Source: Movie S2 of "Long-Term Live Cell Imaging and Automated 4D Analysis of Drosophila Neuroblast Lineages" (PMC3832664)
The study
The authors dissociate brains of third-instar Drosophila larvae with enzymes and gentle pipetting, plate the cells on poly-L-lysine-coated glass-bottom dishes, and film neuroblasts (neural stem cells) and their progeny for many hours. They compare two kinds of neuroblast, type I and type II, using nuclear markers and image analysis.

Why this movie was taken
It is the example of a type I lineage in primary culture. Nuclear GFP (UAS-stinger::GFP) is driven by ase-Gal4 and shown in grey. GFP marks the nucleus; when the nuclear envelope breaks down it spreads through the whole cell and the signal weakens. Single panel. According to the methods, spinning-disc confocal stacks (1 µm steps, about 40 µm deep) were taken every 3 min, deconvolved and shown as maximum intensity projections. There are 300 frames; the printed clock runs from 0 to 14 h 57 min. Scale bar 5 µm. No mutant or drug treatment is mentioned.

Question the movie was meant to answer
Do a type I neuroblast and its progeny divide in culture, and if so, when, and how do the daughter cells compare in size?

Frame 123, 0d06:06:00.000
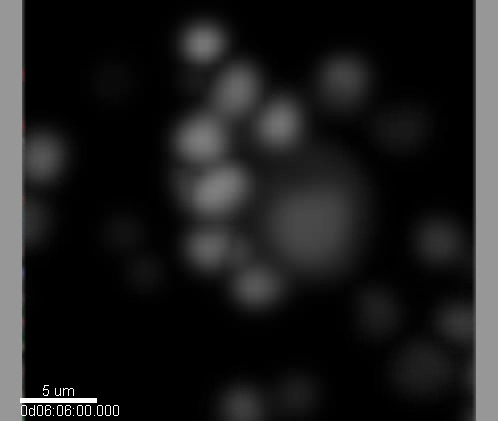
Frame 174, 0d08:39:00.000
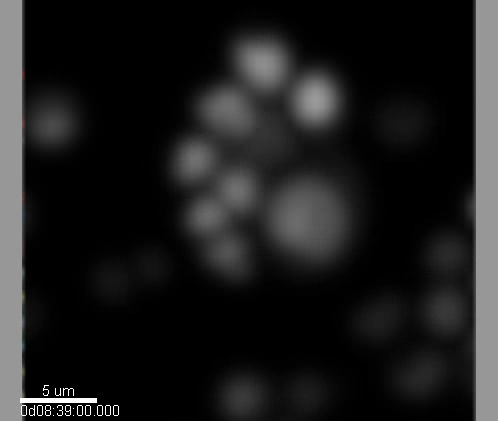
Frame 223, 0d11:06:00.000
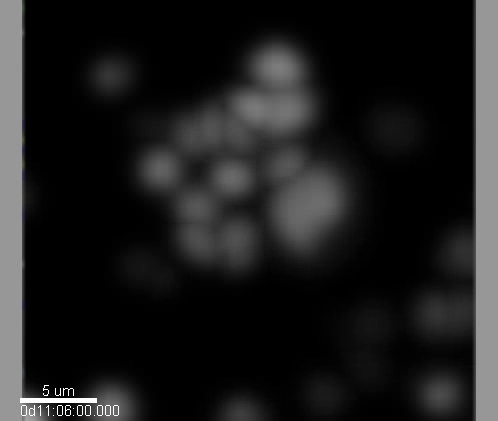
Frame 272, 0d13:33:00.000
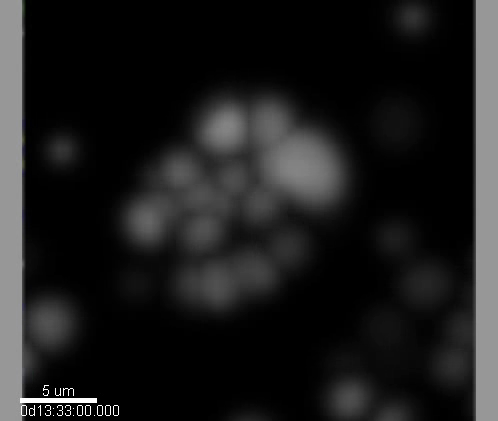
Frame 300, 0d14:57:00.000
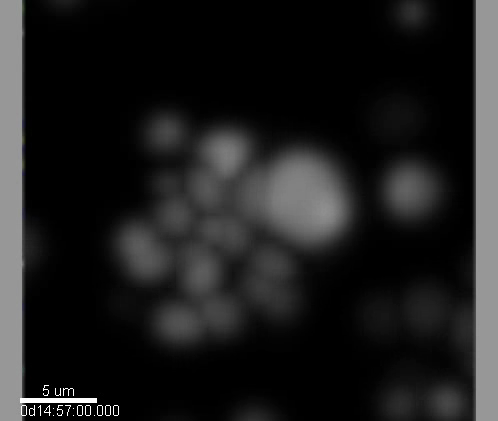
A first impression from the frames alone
The last GMCs may be keeping their four-hour timer while one fails to divide, rather than all slowing together. Frames: one GMC loses nuclear confinement at 12:57, and the GMC touching the neuroblast fades to a broad haze at 14:54-14:57. Inference: if the first is the eighth-born (birth 8:24), it waited about 4.5 h, only modestly late. If the haze is the ninth-born (birth 10:45) entering mitosis, it waited about 4.2 h and is on schedule. The seventh-born (birth 7:09) would then have stayed undivided for over 7.5 h. This competes with my earlier reading that GMCs slow along with the neuroblast, and would favour a cause particular to the neuroblast plus one arrested or precociously differentiating GMC. Identities are uncertain in the crowded projection, and the haze may be overlap.

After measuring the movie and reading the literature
Two late daughter cells overran their division timing
In one cultured fly brain stem-cell family, the first six daughter cells each divided 3.65 to 4.0 hours after birth, but the seventh and eighth both appear to have waited longer, which does not fit the idea that late daughters keep their timer while only one fails.

The decisive tests, 3D tracking and a second type I lineage filmed past ten hours, could not be run; what follows rests on projections of one lineage.

A type I neuroblast in this movie buds off nine ganglion mother cells (GMCs), each expected to divide once. The first reader proposed that the last GMCs keep a four-hour timer, with the eighth dividing at 12:57, the ninth entering mitosis at 14:54, and only the seventh failing.

The division at 12:57 is real: one nucleus disperses at frame 260, and smaller nuclei follow. The final haze is not demonstrated mitosis. That nucleus reads 85-87 in the last two frames, close to a dip at frame 270 (83) from which it recovered, whereas a genuine GMC breakdown in the same movie falls to about 50. It is increasingly overlapped by the neuroblast. The movie ends too soon to exclude the start of a breakdown.

The timer can be measured. Six of six early GMCs broke down 73-80 frames after birth, mean 3.85 h, SD 0.13 h. On that clock GMC7 was due at frame 221, GMC8 at 246 and GMC9 at 293. No GMC breakdown was seen at the first two times; three bright nuclei persist to frame 259. If GMC8 divided at frame 260 it took 4.55 h, 5.4 SD late; if GMC7 did, 5.8 h. Whichever did not divide stayed intact at least 6.5 h. So two of two, GMC7 and GMC8, were late. GMC9, undivided for 84 frames, is only at the edge of normal.

Identities are less certain. GMC9 most likely brightens beside two already bright nuclei over frames 219-222 and is the bright nucleus intact at the end, not the haze. The haze traces to GMC7 or GMC8. Average brightness weakly favours GMC7 as the divider, but the gap shrinks across the jump at frames 216-217 and frame 217 itself favours a swap. A version with GMC8 modestly late and GMC7 long delayed survives at about one third.

The neuroblast's intervals go from 23-25 frames to 47, then no division for 84 frames. The paper notes increasingly variable neuroblast cycles and analysed only the first 10 h; Fig. 3C shows a long last cycle too. Late slowing of this lineage is the simplest account, but the cause is untested, and GMC5 and GMC6 divided on time after the neuroblast had begun to slow. The specific hypothesis is not supported.

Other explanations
1. First reader's reading (GMC8 divides at 12:57 near schedule, GMC9 haze on schedule, GMC7 alone arrested): about 7%. For: GMC8 as divider is possible (about 40% in all) and would leave GMC7 undivided at least 7.75 h. Against: 4.55 h is 5.4 SD beyond the first six; the haze traces to GMC7/8, not GMC9; its signal is not at a mitotic level.
2. GMC8 divides modestly late and GMC7 is long delayed or arrested (a weaker version): about 33%; it overlaps with the kept claim, since both are late. For: the identity swap at frames 216-217 is open and brightness at frame 217 favours it. Against: average brightness order before and after.
3. The haze is a true breakdown beginning in the last one or two frames: about 20%. Frame 260 also looked like a modest fade before frame 261; the movie ends. It would be GMC8 at 6.5 h or GMC7 at 7.75 h, both very late.
4. The haze is overlap or a fall in z under the neuroblast: about 80%. For: the frame-270 dip that recovered and the growing overlap.
5. Light damage or culture exhaustion versus programmed slowing or early differentiation: untested; there is no damage, chromatin or fate marker.

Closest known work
Nearest: PMC3832664 (opened, the source): same cells and movie; GMC interval 4.2 h and increasing variability of the neuroblast cycle late in culture. Left as new: only that two GMCs in this one lineage overran the interval after the analysed window.
PMC3379951 (opened in passages): primary larval brain culture; mitotic cells persist for days (1.1-2.6% PH3 positive). Population counts, no lineage-resolved GMC timing in the passages read.
PMC3084296 and PMC9359583 (abstract openings only): Prospero with Dacapo or Cyclin E in cell-cycle exit and the single GMC division; relevant to an arrested GMC, no such timing seen in the openings.

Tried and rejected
An automated neuroblast-mitosis detector failed its positive control on the main movie (it found no mitosis among the visible ones), so its output for all movies was discarded. Automated blob tracking lost GMC7 and GMC8 at frames 214-216; identities there rest on manual tracks and brightness. Neuroblast nuclear area by threshold merged with neighbours and was not used. S3 was looked at for late slowing: neuroblast mitoses near frames 20, 80, 140, 202 and 272 in sampled frames give no clear slowing, but the sampling is coarse and the lineage is type II.

